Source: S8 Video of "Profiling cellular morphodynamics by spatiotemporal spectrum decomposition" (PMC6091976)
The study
The authors film living Cos7 cells (monkey kidney, fibroblast-like), track the local motion of the cell edge over time, and develop a computational method that breaks this motion into frequencies and amplitudes in order to sort stretches of the edge by how they move.

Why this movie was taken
It provides a signalling readout to set beside the edge motion of the same cell. One Cos7 cell on fibronectin-coated glass expresses a dual-chain FRET biosensor (dTurquoise and YPet) for the GTPase Rac1, a regulator of the cytoskeleton; no perturbation is described for this cell. Colour shows normalised FRET intensity, that is, Rac1 activity, on the printed scale from 0 (dark blue, low) to 0.5 (dark red, high); black is background outside the cell. Single panel, widefield epifluorescence with a 40x objective, one image every 5 s for 20 min; clock printed at upper right. Scale bar 30 µm.

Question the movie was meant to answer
Where in the cell is Rac1 active, does this change over time, and does it bear any relation to how the nearby cell edge moves?

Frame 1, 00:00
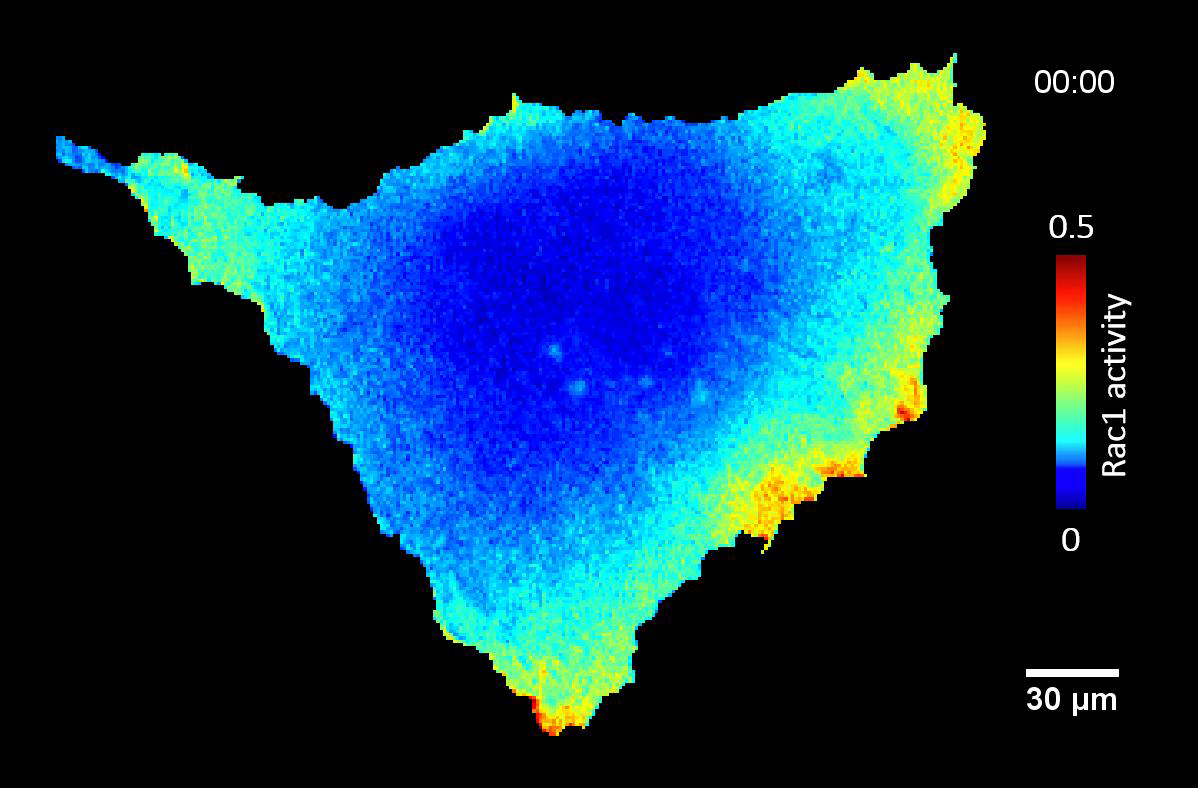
This Cos7 cell spreads on fibronectin, gripping it through integrins and pushing its margin outward with branched actin. Rac1 is a switch in that machinery: exchange factors (GEFs) load it with GTP at the membrane, GTP-Rac1 activates the WAVE complex and through it Arp2/3, and GAPs shut it off, while GDI holds inactive Rac1 in the cytosol. In dual-chain sensors of this type, FRET rises when GTP-loaded Rac1 on one chain binds an effector domain on the other, so the signal reports the local balance of loading and shut-off. The movie asks whether that balance shifts as the nearby edge moves.

At the start the cell is already polarised in its signalling. Rac1 activity is lowest over the central body, which probably includes the nucleus, and climbs toward the periphery, though thickness and out-of-focus light in widefield could exaggerate this gradient. The margin is uneven: activity peaks in patches along the broad side opposite the narrow tapering process and at the two corners bounding that side, while the other two sides stay mostly low. The tapering process is intermediate at its base and low where it narrows and runs out of the recorded field, so its true tip is not seen. A few small spots in the low centre may be vesicles carrying sensor. The active, ragged margins are candidates for protrusion, but one frame cannot show motion.

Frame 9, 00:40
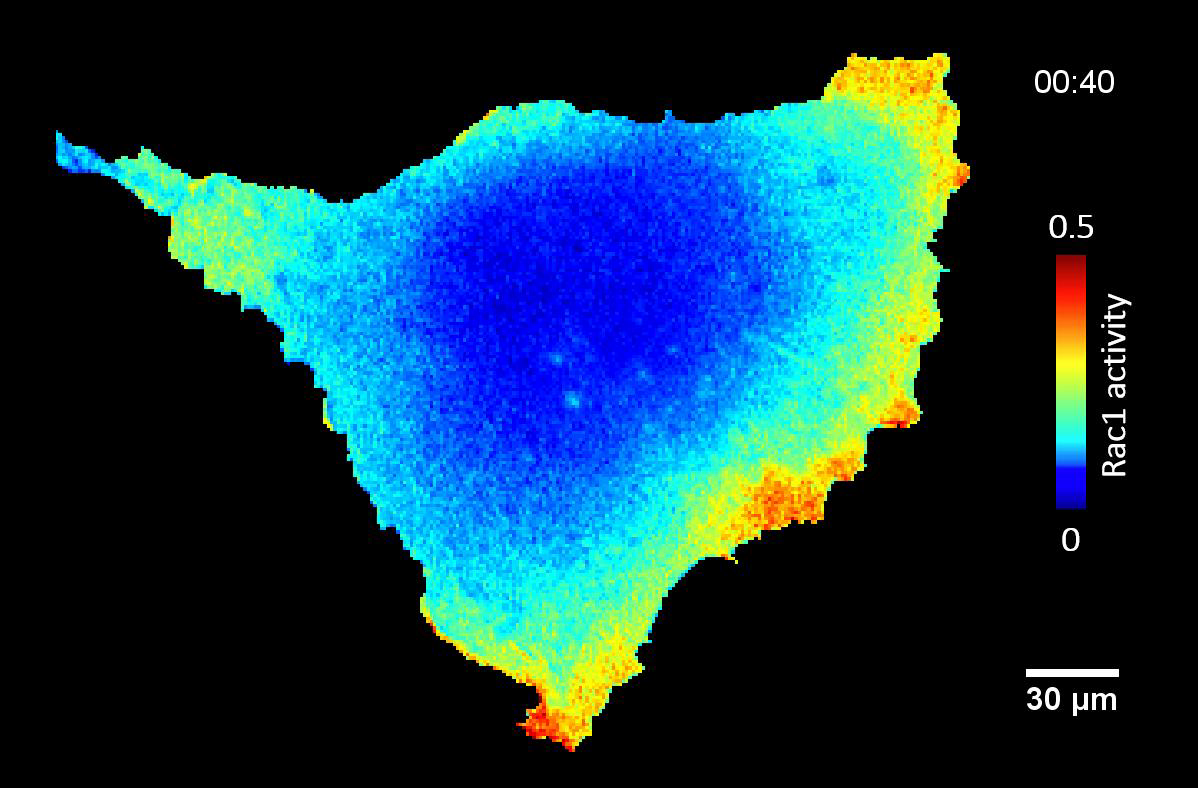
Rac1 activity fluctuates along the margin within tens of seconds, while its overall polarity holds. The broad side and the corner farthest from the tapering process dim until about 00:25, then recover and exceed their starting level by 00:40. GEF loading probably outpaced GAP shut-off in that second phase, but since even the low-activity sides and the body follow the same course, a focus or intensity drift could contribute.

Edge motion gives a first, mixed comparison. At the far corner, the outer lobe withdraws steadily by about 9 µm, while activity there falls until 00:25 and also after it climbs again, so retraction runs through both phases. The corner's upper flank pushes out a blunt, ragged lobe that is already advancing while activity is still low, and reaches among the highest activity in the cell only by 00:40. The bottom corner also extends slightly and stays strongly active. The widening lobe fits Rac1 accompanying Arp2/3-based protrusion, yet the stretch between the bottom corner and the broad-side patch becomes more concave while its activity rises, so activity alone does not predict advance.

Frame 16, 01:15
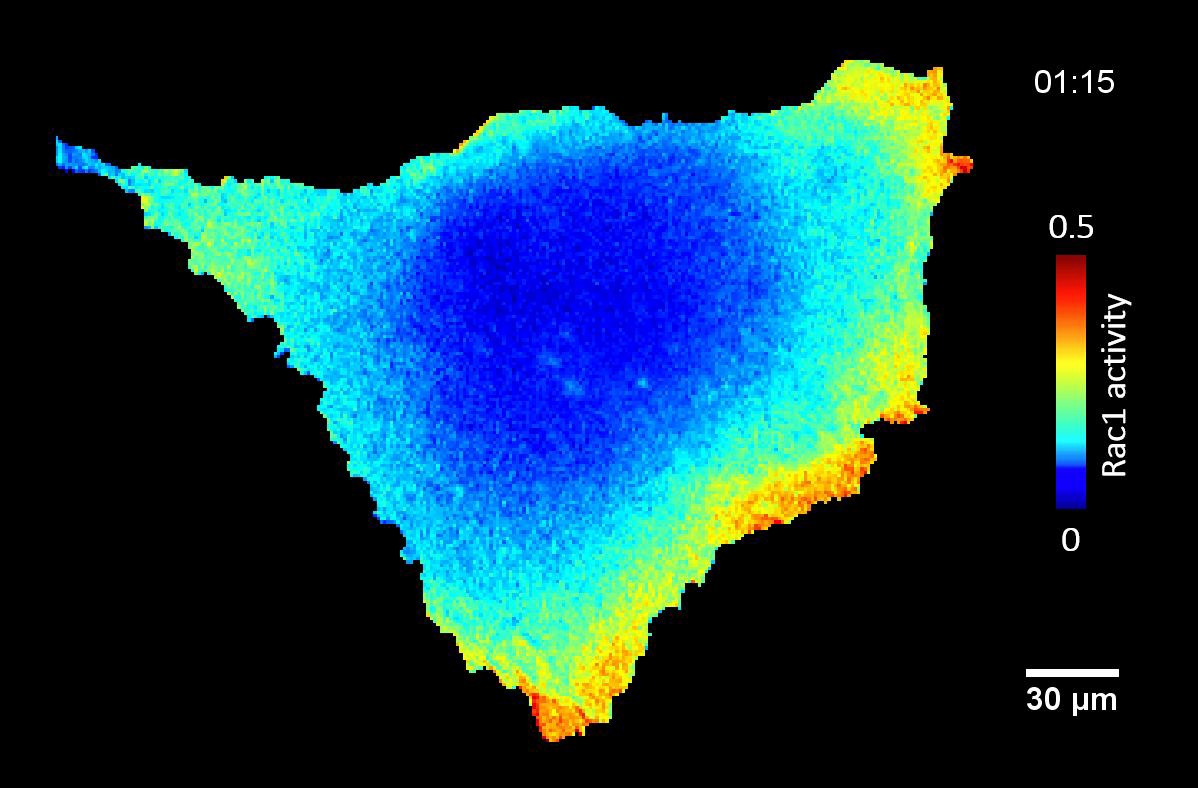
The cell is redistributing Rac1-driven protrusion along its broad side, with neighbouring stretches doing opposite things. The active patch extends toward the far corner, and the edge there fills its former step and advances while activity stays high. The concave stretch beside it, which was indented as activity rose, now fills in by several micrometres. That refines the earlier exception: activity may have led advance here by some tens of seconds, though one case cannot establish a delay.

Nearer the far corner, the margin pulls back, losing its ragged outline and much of its activity, probably because GAP shut-off outpaces loading and contraction wins over Arp2/3-based pushing. The corner's upper lobe also dims and recedes slightly. Pointed tips persist beside this retreating margin, perhaps held by adhesions; their very high readings are less secure because thin regions give little signal. Frame-to-frame flicker affects the whole cell, so these local contrasts are the stronger evidence.

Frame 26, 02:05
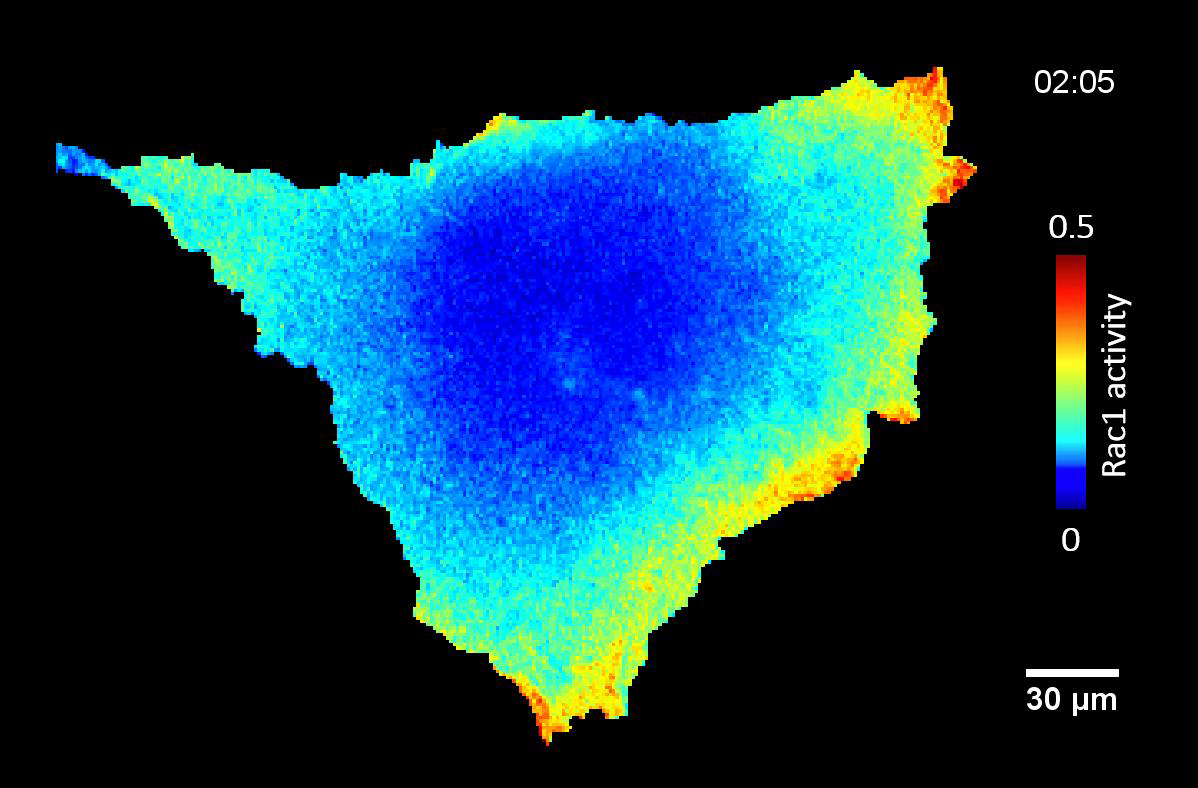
The cell now remodels its low-activity side, so modest membrane movement does not require Rac1 activity as high as on the broad side. A shoulder pushes out several micrometres beside the base of the tapering process, where activity stays intermediate, while the margin just below loses its ragged outline and draws into a smooth concave arc. Such an arc probably reflects cortical contraction pulling the edge taut between adhesions, though myosin and adhesions are not labelled here.

On the broad side, the patch keeps high activity but its edge stops advancing and withdraws slightly, so high Rac1 activity can also coexist with a stalled margin; adhesion, membrane tension or contraction may limit Arp2/3-driven pushing. At the far corner, the upper lobe hollows between two points, while the lower tip broadens and becomes strongly active. The cell-wide dip near 01:40 and rebound by 01:50 could be imaging drift, so these local differences are more telling.

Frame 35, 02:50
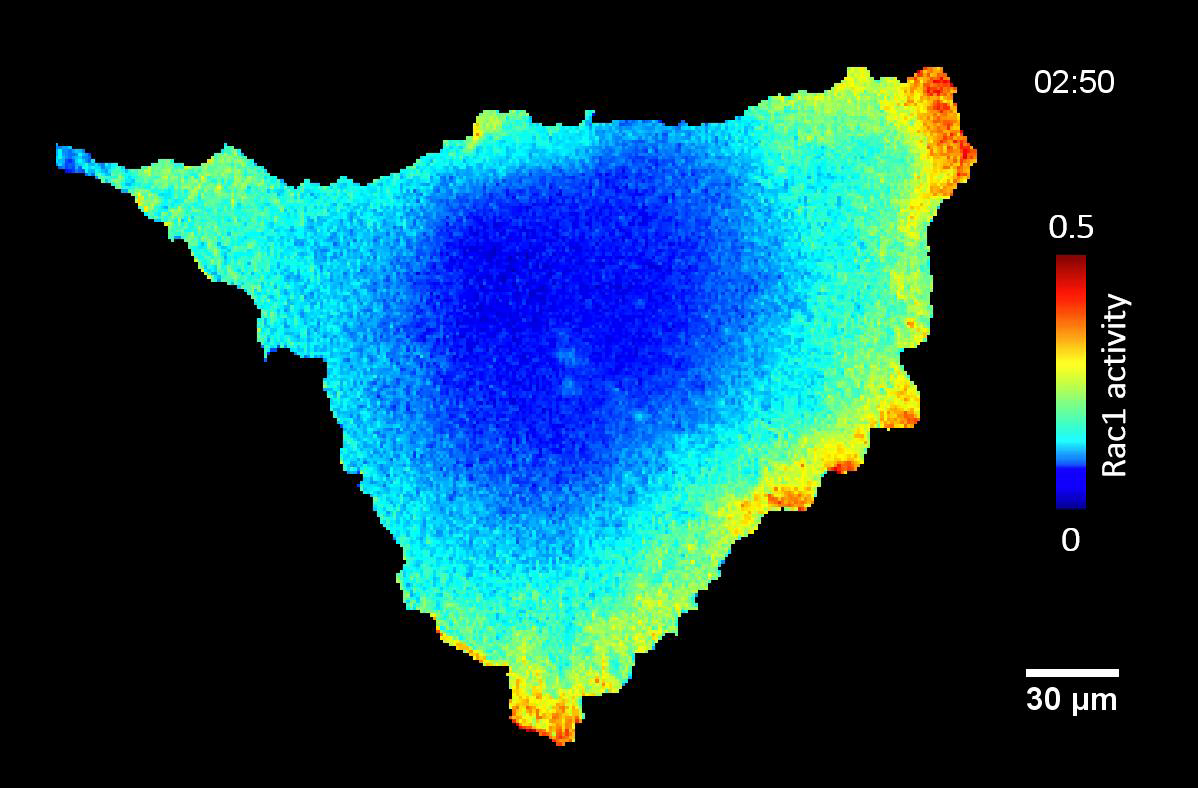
The cell is concentrating Rac1 activity into smaller protruding units. At the far corner, the hollow between its points fills steadily from about 02:15, mostly by 02:40, and by 02:50 upper lobe and lower tip form one continuous, strongly active front. Activity there stays about 2.5 times the cell average throughout the filling, the clearest match so far between high Rac1 and advance, as expected if GTP-Rac1 drives Arp2/3-based filling of the gap.

On the broad side, the continuous active patch splits into two short bulges, each with an activity peak at its edge, while a notch opens beyond the neighbouring active tip. Local loading, adhesion or membrane tension could probably set such spacing.

The bottom corner reshapes asymmetrically: its broad-side flank withdraws, leaving a narrow tip by 02:30, then its opposite flank, already rimmed by high activity, widens into a blunt active lobe by 02:50. At the base of the tapering process, the margin bulges several micrometres at only intermediate activity, again showing that peak Rac1 is not required. The cell-wide rise near 02:20 and dip near 02:30 could be imaging drift.

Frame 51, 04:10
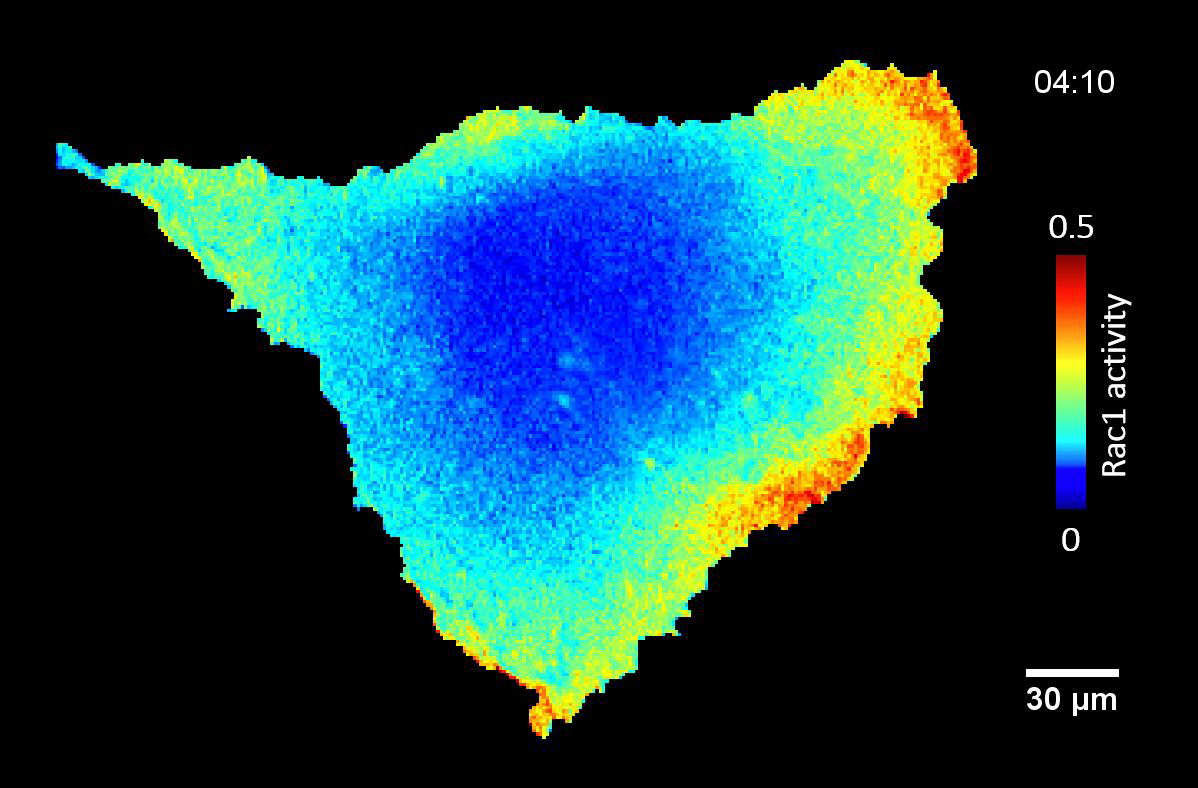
The cell rebuilds a broader Rac1-active front, so the small units of the last note were transient. On the broad side, the two bulges join into one continuous band whose edge advances several micrometres, mostly after 03:50. The band looks stronger and deeper at 04:10, but the whole cell dims sharply at 04:00 and rebounds within 10 s, and relative to the cell average the band stays near its earlier level. The advance therefore fits Arp2/3-driven pushing at sustained high activity rather than fresh GEF loading. The notch fills early, and the formerly retreating margin toward the far corner pushes out shallow lobes. The far corner also rounds and widens along its upper flank.

The bottom corner opposes this trend: its blunt lobe withdraws to a point by about 03:05 while its rim stays highly active, then buds a small active tip by 04:10. Contraction or lost adhesion probably overcomes pushing there, though thin-edge readings are uncertain.

On the low-activity side, the bump nearest the body spreads into a wide bulge at moderate activity, and a thin spur below the process base retracts, perhaps after releasing an adhesion.

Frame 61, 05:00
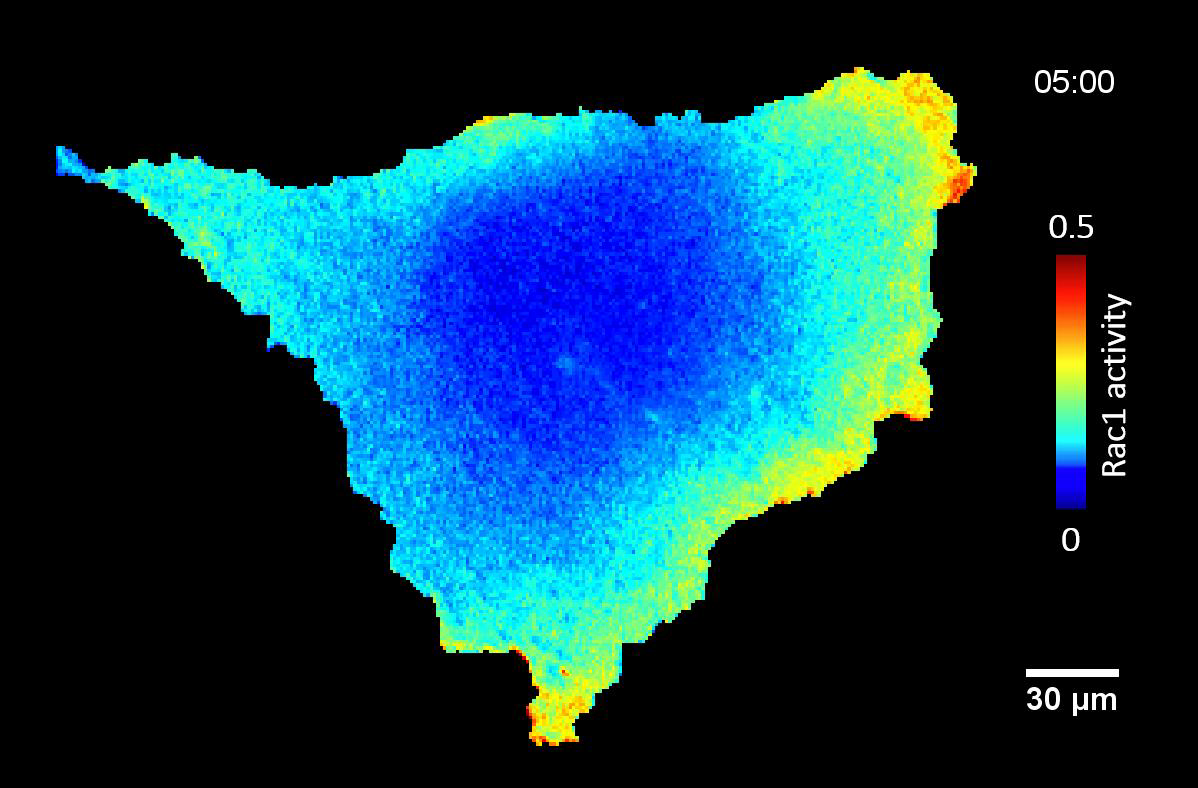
The cell is shutting down the broad-side front it had just rebuilt. The active band narrows toward the margin and fades, most clearly from 04:45, while its edge withdraws several micrometres and loses its ragged outline. Withdrawal is already visible by 04:35 with activity still high, so the loss of Rac1-GTP does not clearly precede it; contraction or tension may have beaten Arp2/3-driven pushing first. The process and body also dim by 05:00, so drift may contribute, but shut-off probably exceeds loading in this band, which fades more strongly.

Other stretches behave differently. The margin between this band and the bottom corner bulges slightly despite weaker activity. At the bottom corner, the small active tip lengthens, then widens into a blunt process, while its low-activity-side flank draws in beside it, leaving a shoulder, and loses most of its highly active rim. At the far corner, the outer edge recedes into a hollow by 05:00, leaving the still-active lower tip projecting, perhaps held by adhesion.

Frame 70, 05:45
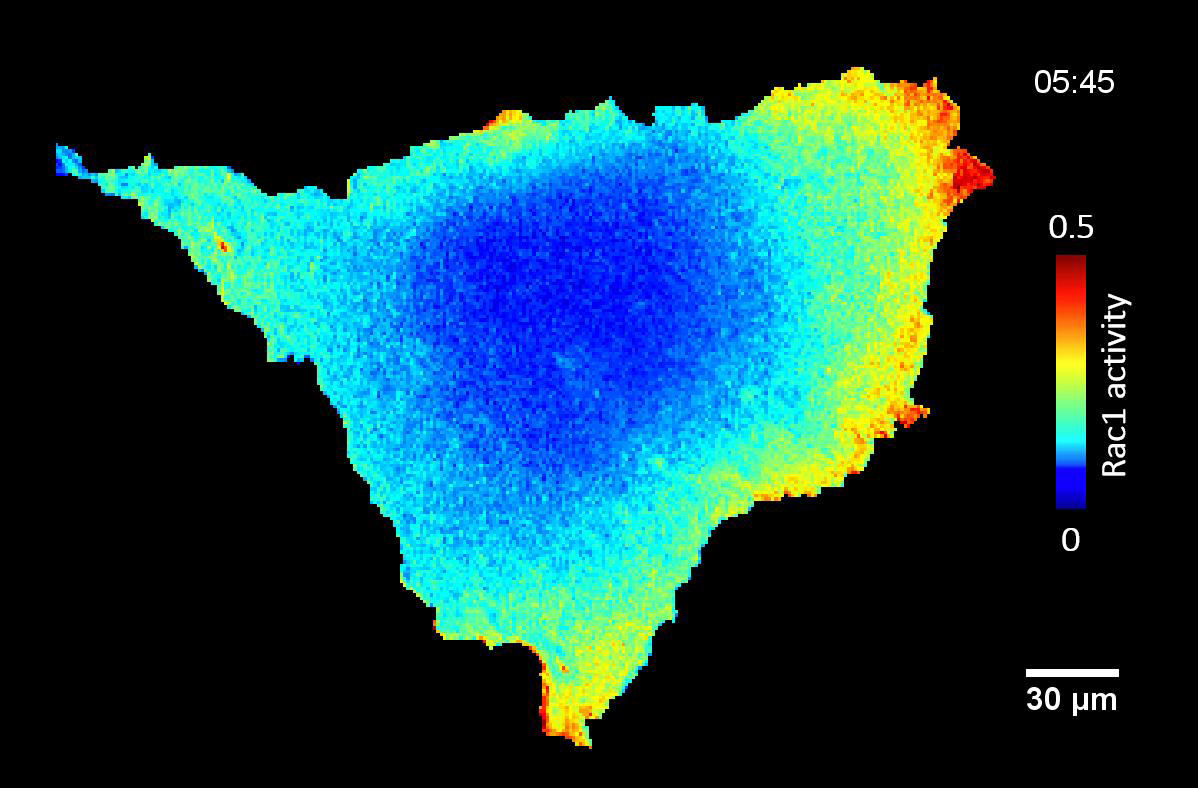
The cell now concentrates its protrusive effort at its two corners. At the far corner, the lower tip lengthens as a narrow spur by 05:15, then widens into a blunt lobe that projects several micrometres farther by 05:45. The whole lobe reaches the highest Rac1 activity in the cell, and the adjoining upper lobe brightens too, a good fit to Rac1-driven Arp2/3 pushing.

The bottom process leans toward the broad side: its broad-side flank advances and fills the step there at moderate activity, while its opposite flank draws in despite a highly active rim. The neighbouring bulge meanwhile retracts, briefly leaving a point, probably held by an adhesion, until about 05:30. Together these changes straighten the margin.

The broad-side band brightens from about 05:20, but only as the whole cell recovers from a dip near 05:05–05:10. Relative to the cell average its activity keeps falling slightly, so the local shutdown continues, as expected if GAP shut-off still exceeds loading there. The band's edge nearly stalls, while the margin beside it withdraws to leave a small active tip.

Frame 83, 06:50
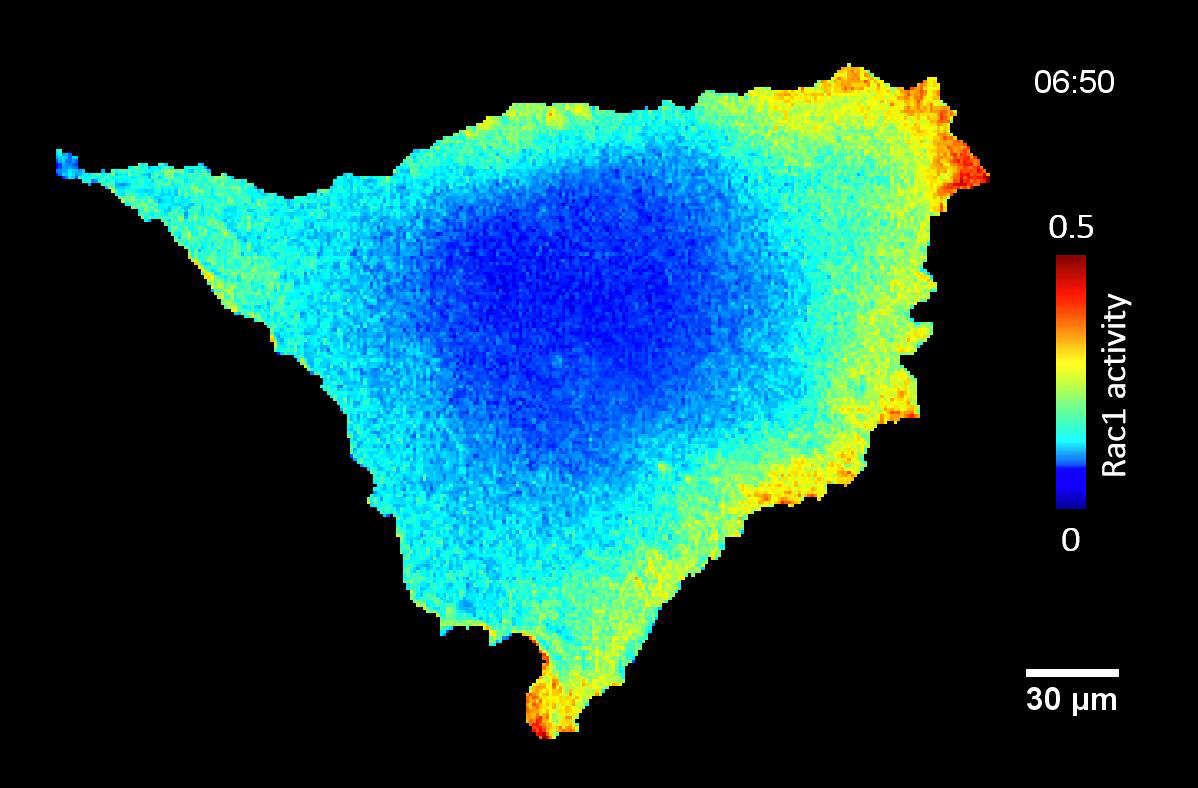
The cell extends Rac1-linked protrusion sideways from the broad-side patch toward the bottom corner. A small active lobe appears beside the patch by 06:20, then neighbouring margin advances until the concave step is a nearly straight slope by 06:50. A moderately active band develops behind this edge, consistent with loading and Arp2/3-driven pushing spreading laterally. Farther along, the flank next to the bottom corner withdraws.

The bottom process reverses its lean: from about 06:30 its highly active opposite rim, which had been drawing in, pushes out a blunt lobe. At the far corner, the lower lobe shrinks to a thin spur by 06:20–06:30, then rebuilds a broader, highly active base by 06:50. Between this lobe and the patch, small teeth and notches form as activity falls, probably reflecting uneven adhesion and pushing.

Between the tapering process and far corner, the margin smooths into a bulge that advances several micrometres at moderate activity. The cell-wide dip near 06:05 may be drift.

